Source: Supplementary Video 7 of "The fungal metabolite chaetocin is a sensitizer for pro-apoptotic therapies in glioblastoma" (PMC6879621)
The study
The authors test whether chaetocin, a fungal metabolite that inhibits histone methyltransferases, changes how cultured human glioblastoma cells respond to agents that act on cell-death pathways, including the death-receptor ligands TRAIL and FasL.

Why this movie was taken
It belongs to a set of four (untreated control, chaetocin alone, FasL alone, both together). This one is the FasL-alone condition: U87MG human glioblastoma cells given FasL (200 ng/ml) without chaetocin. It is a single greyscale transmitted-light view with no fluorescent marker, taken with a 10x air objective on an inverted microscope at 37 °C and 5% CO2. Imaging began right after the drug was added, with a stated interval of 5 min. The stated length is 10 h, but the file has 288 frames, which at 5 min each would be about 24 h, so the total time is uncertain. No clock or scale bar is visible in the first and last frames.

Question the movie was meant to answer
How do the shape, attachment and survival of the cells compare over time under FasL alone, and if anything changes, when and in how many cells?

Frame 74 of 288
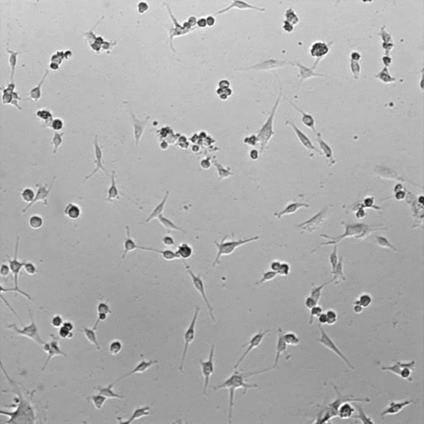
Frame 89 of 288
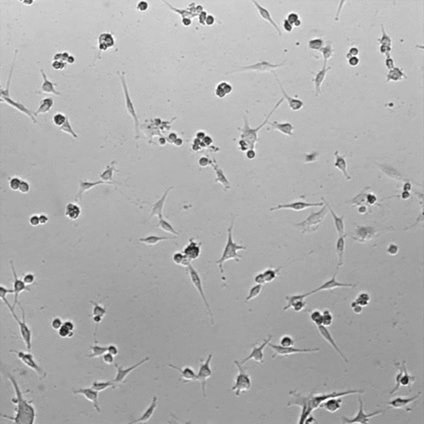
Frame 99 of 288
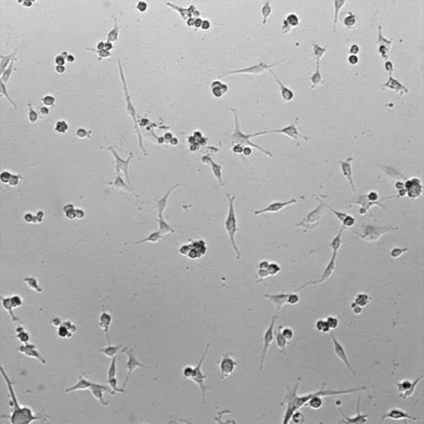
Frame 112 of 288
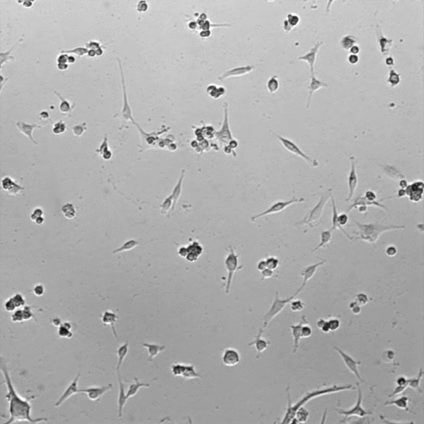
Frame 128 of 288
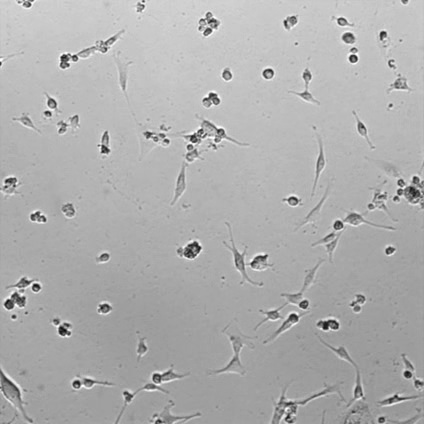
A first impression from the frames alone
Lumpy, collapsed-looking cells re-spread repeatedly. Clumps and balls that resemble apoptosis reopen into spread cells at 87 to 97 and 115 to 128, and some spindles cycle through ball and spindle more than once. This may be contractile cycling, weak adhesion, or recovery from sublethal caspase activation (anastasis, known in other cells). If the last holds, FasL alone could create survivors with a history of caspase activity, which chaetocin might convert to death. The movie cannot show caspase activity.

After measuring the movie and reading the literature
Clumps reopen as live cells leave round bodies
In 4 of 6 reopening clumps followed under FasL alone, the dark round bodies never spread and a separate living cell moved or was uncovered beside them, while smooth single cells rounded and re-spread both with FasL and in untreated cultures.

The claim of recovery from apoptosis needs a caspase reporter, which this movie lacks, so it could not be tested. What could be tested is whether the collapsed-looking bodies themselves re-spread.

I followed six sites, chosen for looking most like reversal. In 4 of 6 they do not. At the upper left a clump opens at frames 90-95 and two spread cells come out, but its dark balls remain. Right of centre, a dark ball rides on a moving spindle and never spreads; elsewhere a blebby lump stays a ball for 60 frames beside its active partner. A lumpy mass floats off at 88 and uncovers a spread cell. One site, lower left, is a division. One, upper left, is unresolved: a black ball lightens as a pale cell leaves, and a smaller ball remains. Drift and repeated frames are excluded. That the dark bodies are dead is inferred.

Smooth single cells do round and re-spread, and about three FasL cells do so more than once. I scored automatically found cycles with labels hidden. True single-cell cycles were 11 of 23 in FasL, 5 of 23 in the matched control, 16 of 38 in a second control, 5 of 14 scored in chaetocin alone and 0 of 11 in chaetocin plus FasL. None of the 11 FasL events had blebs or fragments. So the behaviour is ordinary in these cells.

Its frequency is not equal, and this goes against a fully ordinary reading. Per 1,000 spread object-frames it was 4.2 in FasL, against 0.75 in the matched control (p=0.002) and 1.95 in the second (p=0.08). The 11 events come from about seven cells, there is one field per condition, and density differs, so these p values are too small. Two earlier measures pointed the other way, though lasting dark balls dilute them, and the combination movie shows none. CD95 ligand can activate RhoA/ROCK (PMC4908414), so a contractile effect is plausible but untested.

Recovery after caspase activation is known elsewhere with reporters (PMC6170572, PMC9942801). A silent caspase history in smooth cyclers cannot be excluded.

The paper plots cell numbers, with FasL alone falling to about 40% by 10 h (Fig. 3d), and shows that FasL viability loss needs caspase-8 (Supplementary Fig. 3). I found no mention of re-spreading in passages read. Interest is low: overlap, division and ordinary motility explain most of what is seen, with one weak lead on frequency.

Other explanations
Anastasis after sublethal caspase activation (about 4%). For: known in other cells; FasL loss of viability here needs caspase-8. Against: 0 of 11 FasL single-cell cycles had blebs or fragments; no washout is stated; 21 such cycles occur in untreated cells. Smooth cyclers with a caspase history cannot be excluded.
FasL raises contractility or weakens adhesion in survivors (about 15%, additional to the main explanation). For: 4.2 cycles per 1,000 spread frames versus 0.75 in the matched control (two-sided exact conditional test p=0.002) and versus pooled controls p=0.010. Against: versus the second control 1.95, p=0.08; versus chaetocin alone p=0.06; about 7 cells give the 11 events, so p values are too small; one field per condition; FasL field sparser, so isolated cells are easier to track; 0 of 11 in chaetocin+FasL, which also contains FasL (p=0.005), does not fit a simple FasL effect unless those cells die first. An earlier unblinded look at 42 ball tracks each gave fewer single-cell reopenings in FasL (about 4) than in control (about 14), and round-to-spread per round frame is lower in FasL, 31.5 versus 50.1; lasting dark balls dilute both.
Mitosis alone: 1 of 23 FasL cycles, 6 of 23 in Video 5, so not sufficient. Blebs seen before re-spreading in controls mostly accompany division.
Drift or duplicated frames: excluded by a check.

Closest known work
Nearest opened: PMC6170572 (passages), anastasis review: blebbed, shrunken, caspase-positive cells recover after washout. Same: recovery from a collapsed shape. Differs: reporter and washout there; neither here, and no blebbed single cell recovers here under FasL.
PMC9942801 (passages): HeLa cells survive direct caspase-3 activation and divide; reporter, no death ligand.
PMC4908414 (passages): cleaved CD95L activates Akt and RhoA/ROCK signalling and motility; supports plausibility of the contractility rival; no rounding cycles in passages read.
PMC7569913 (passages): U87 cells rounded or elongated depending on conditions; not cycles in time.
Seen only in search: PMC4352766 (minority MOMP), PMC9730406 (CD95 in glioblastoma).
Left as new: nothing established; at most an unreplicated higher cycling rate in one FasL field. "Already known" rests on the untreated movies and general knowledge, not on a paper that describes these cycles.

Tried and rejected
First filter timed out, replaced; two detector errors fixed. Ball detector used for sampling only, as it misses balls in clumps. Raw cycle rates (8.8 versus 3.5 and 4.6) rejected: 12 of 23 FasL events failed visual scoring. TRAIL movie: script found no cycles and stopped; not read as absence. Blinding is imperfect: the second sheet held no FasL-alone events, so FasL was scored only in the first; one scorer. Time not recalibrated; at 5 min per frame, frames 87-128 are about 7-10.6 h.

